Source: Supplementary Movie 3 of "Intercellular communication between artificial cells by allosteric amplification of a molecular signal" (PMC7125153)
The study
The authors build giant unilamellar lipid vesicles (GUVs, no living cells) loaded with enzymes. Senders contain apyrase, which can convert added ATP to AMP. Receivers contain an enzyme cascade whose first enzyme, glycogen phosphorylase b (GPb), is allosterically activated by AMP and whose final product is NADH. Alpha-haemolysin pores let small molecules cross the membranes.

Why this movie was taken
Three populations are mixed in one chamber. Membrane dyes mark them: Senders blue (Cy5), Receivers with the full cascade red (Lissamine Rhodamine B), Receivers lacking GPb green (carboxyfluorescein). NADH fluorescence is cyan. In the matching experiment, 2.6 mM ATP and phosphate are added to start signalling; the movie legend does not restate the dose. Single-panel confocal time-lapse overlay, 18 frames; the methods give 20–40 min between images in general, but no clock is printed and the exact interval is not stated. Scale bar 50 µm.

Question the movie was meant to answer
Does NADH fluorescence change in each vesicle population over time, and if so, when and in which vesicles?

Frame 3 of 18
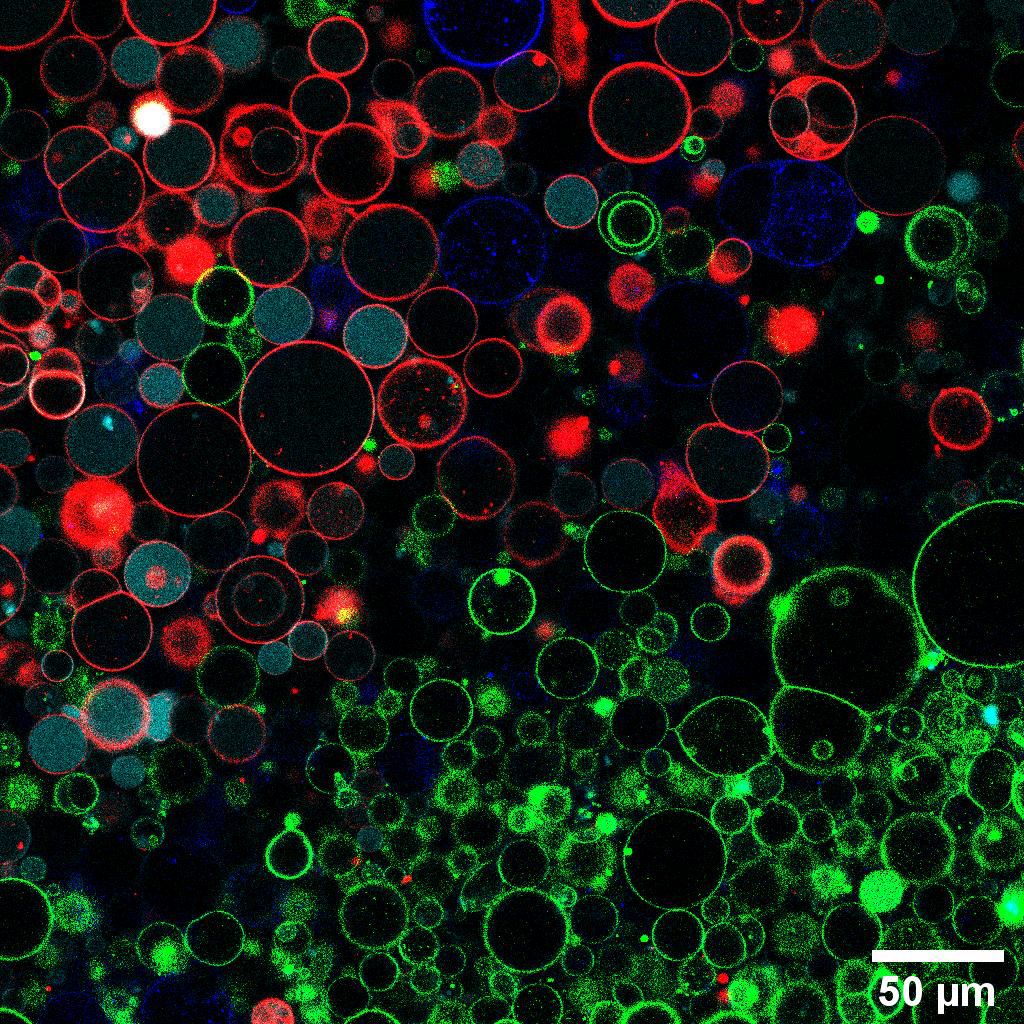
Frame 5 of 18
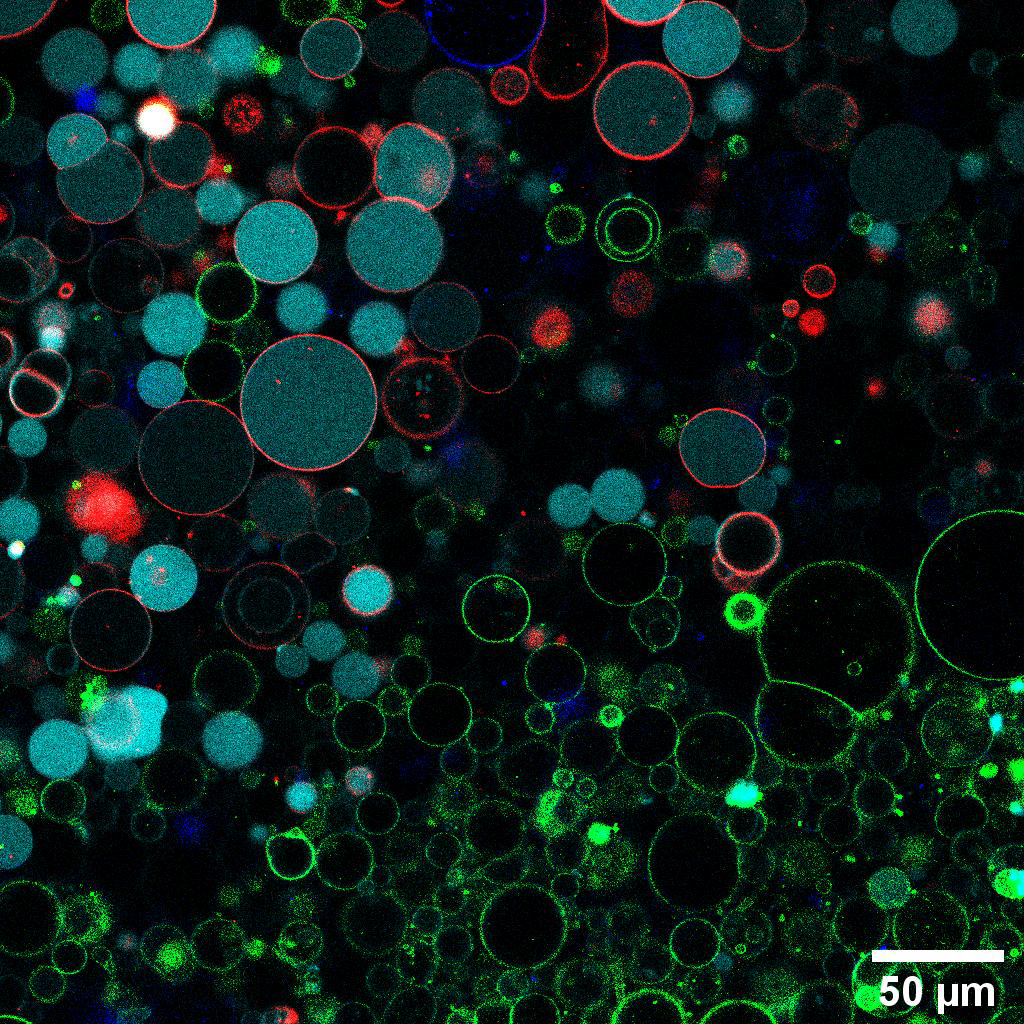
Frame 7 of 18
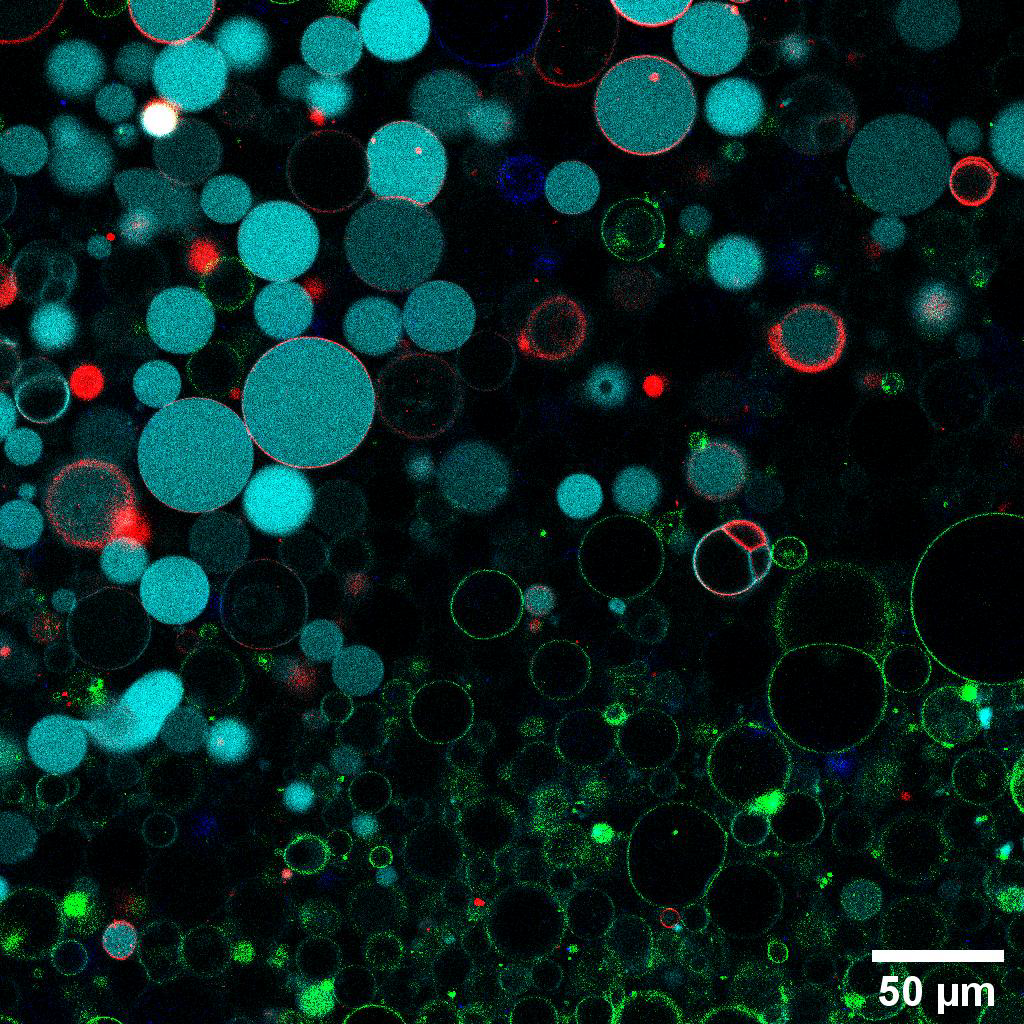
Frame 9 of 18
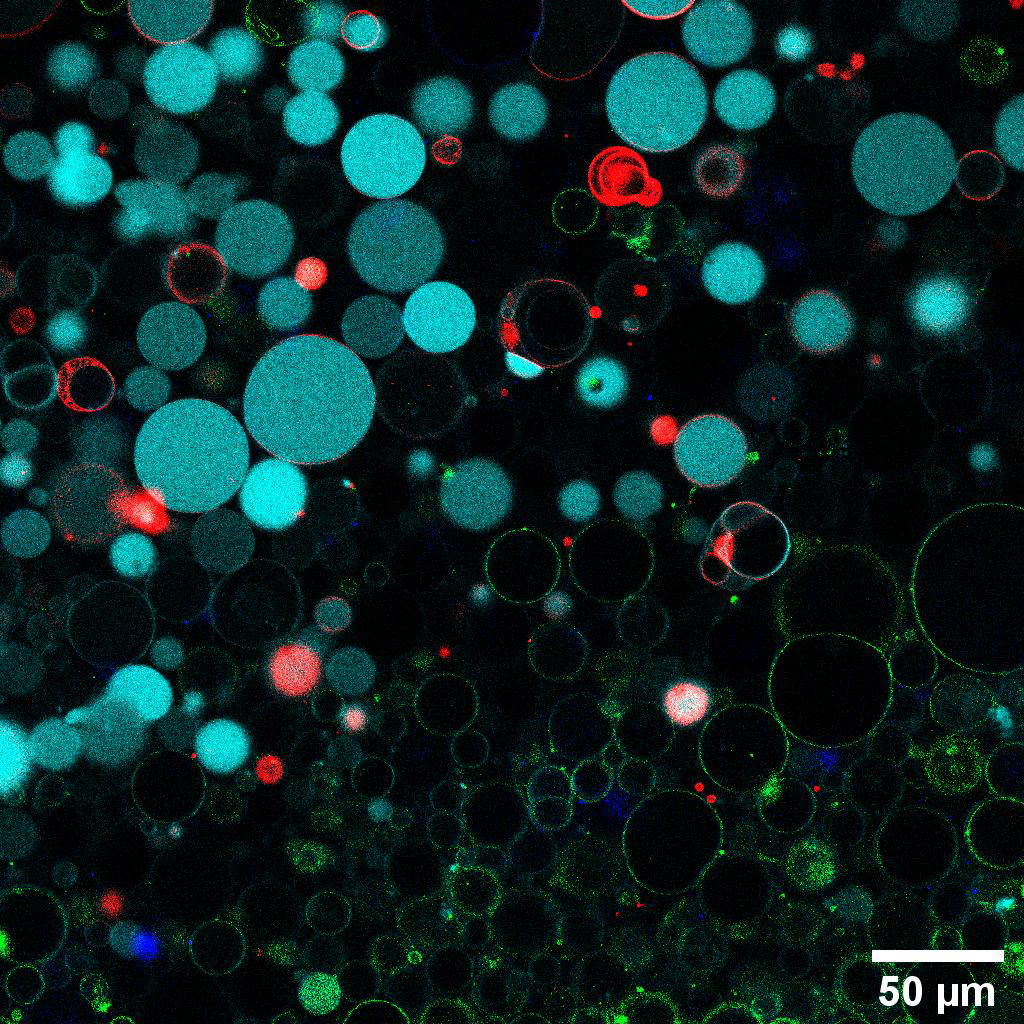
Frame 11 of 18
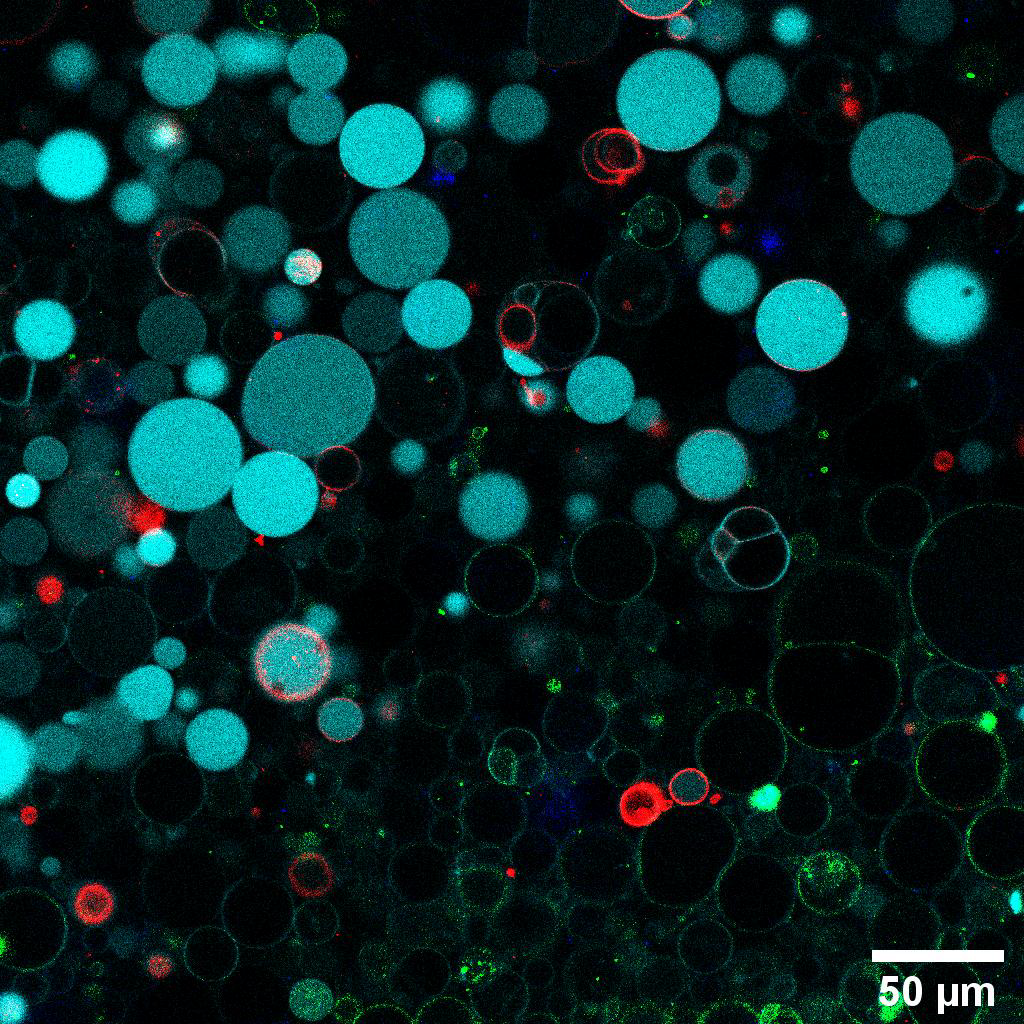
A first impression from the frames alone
Single Receivers suddenly lose NADH signal and then refill, at different times in neighbours. Frames: the larger partner is clearly dimmer in frame 6 than in frame 5, then bright in frame 7. The Receiver above dims in frame 7 and partly recovers by frames 9-10. Both keep their position, outline and approximate size while touching vesicles rise, so a field-wide focus or laser change does not explain it. Knowledge: osmotically stressed vesicles can open transient pores and reseal. Inference: splitting glycogen, one large polymer, into many small sugar phosphates could raise internal osmolarity, so the cascade itself might drive swelling, a brief leak and refilling. If so, the signalling output would limit itself mechanically. Substitution by a similar vesicle or axial motion remains possible at this coarse interval.

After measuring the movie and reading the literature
Two artificial cells dim, then brighten again
Two large artificial cells in one movie lost about 40–45% of their fluorescent-product signal between two images and regained it one to three images later, but whether they briefly leaked or only looked dimmer cannot be told from this movie.

What can be said firmly is narrow: 2 of 2 named Receivers dim and brighten as reported. The decisive tests for a leak (inert tracer, z-stack, fast imaging) are not in this material, so the cause is open.

Receivers normally fill with NADH, peak, and lose it slowly. The larger of the touching pair instead reads 25, 71, 44, 133, 143 in frames 4-8; the one above reads 119, 64, 68, 105, 119 in frames 6-10. Noise is far smaller. The field brightens smoothly and the touching partner triples during its neighbour's dip.

With about 30 min between frames (Fig. 6d), identity matters. The large vesicle keeps its place, contacts and a smoothly bleaching red ring, so it is probably the same one. The upper vesicle was displaced 11 px just before its dip and its radius fluctuates, so it is less certain.

A brief opening that releases small molecules while enzymes and glycogen stay inside is the leading account. The fall is nearly uniform, ends at the vesicle's own edge, exceeds the steady leak, and the red ring does not dip with it. Three results count against it. Both vesicles return to the course expected if nothing had been lost. Regain is fast compared with the late decay. The radius evidence is weak: the large vesicle's swelling is 0.7 px in one channel only and it kept shrinking after the dip, while the upper vesicle shows no drop. A one-frame disturbance of the two-photon NADH reading therefore remains a serious rival. I put the leak at about 40% and 35%.

Osmotic swelling driven by glycogen breakdown was not tested and is disfavoured: the step is nearly osmotically neutral, products can escape, and glycogen is small beside the salts and sugar.

One likely repeat occurs in Movie 4, with AMP and no Senders (206, 148, 174, 198, 211), but that vesicle also moved. Automated hits elsewhere were only partly inspected, so no frequency is claimed.

The paper's text offers gradual efflux. Supp. Fig. 12 (n = 12) plots two abrupt losses without refilling, undiscussed; Supp. Fig. 6 shows no clear case. Supplementary pages 21-22 were not opened as images. The nearest known work, PMC4197780, describes swell-burst pores that reseal under osmotic shock, without enzymes or regeneration. What is left as new is regain after an abrupt fall, in two vesicles, unexplained.

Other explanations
1. One-frame readout anomaly: two-photon excitation or collection disturbed by a vesicle in the light path (about 25%). For: both vesicles rejoin their expected course; traffic is heavy; NADH uses two-photon excitation with the pinhole fully open, unlike the dyes. Against: flat interior, fall confined to one vesicle, red ring does not dip in the same frame. Untested: no transmitted-light or z data. 2. Replacement by a similar vesicle, twice (BIG about 8%, ABOVE about 20%). For: about 30 min gaps; ABOVE shifts 11 px. Against: BIG's place, contacts and smooth ring bleaching. 3. Stepwise alpha-haemolysin insertion (about 10%). For: the paper blames insertion for heterogeneity. Against: added pores should persist and prevent recovery. 4. Focal shift alone (about 5%). Against: outline changes only 2-3%, neighbours brighten. 5. Temporary halt of production with ordinary leak (about 5%). Against: the ordinary leak is too slow. 6. Fusion with an inactive vesicle (under 3%). Against: needs 17-23% more radius. The remainder is unknown.

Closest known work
PMC4197780 (opened, passages) is nearest: GUVs in a hypotonic bath show swell-burst cycles with pores of about 1 s, partial solute loss and resealing. Same, if ours is a leak: partial loss and survival. Differs: imposed osmotic shock, no enzymes, no product regeneration. PMC10859933 (opened, passages): osmotic cycling with stepwise, small losses. PMC7125153 (source, opened): gradual efflux, and abrupt losses without refilling plotted in Supp. Fig. 12. PMC8188222 and PMC12415194 (not opened, search text only): pore resealing or collapse, and peptide-induced transient leakage. Left as new: signal regain in an enzyme-loaded vesicle after an abrupt fall, in 2 vesicles, cause unproven. Searches in checks returned no such case by title and opening.

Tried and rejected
Trackers in checks missed both known dips and their counts were discarded. The third recovered both, but stopped on time and kept duplicate tracks. In Movie 3 it gave 21 raw hits in 606 triplets at R of 20 px or more: 2 are BIG and ABOVE; of the other 19, 7 were viewed: one is the scale bar, several are blurred, overlapping or moving, (20,140) is a weak possible case and (492,510) ambiguous. Two more hits lie on the scale bar by position. About 10 were not viewed, so no frequency is claimed. My first report said most of the 19 were artefacts; that was too strong. It also did not state that both vesicles rejoin their expected course, which lowered the leak probability. Noise, whole-field dimming and fusion are rejected as sole causes.

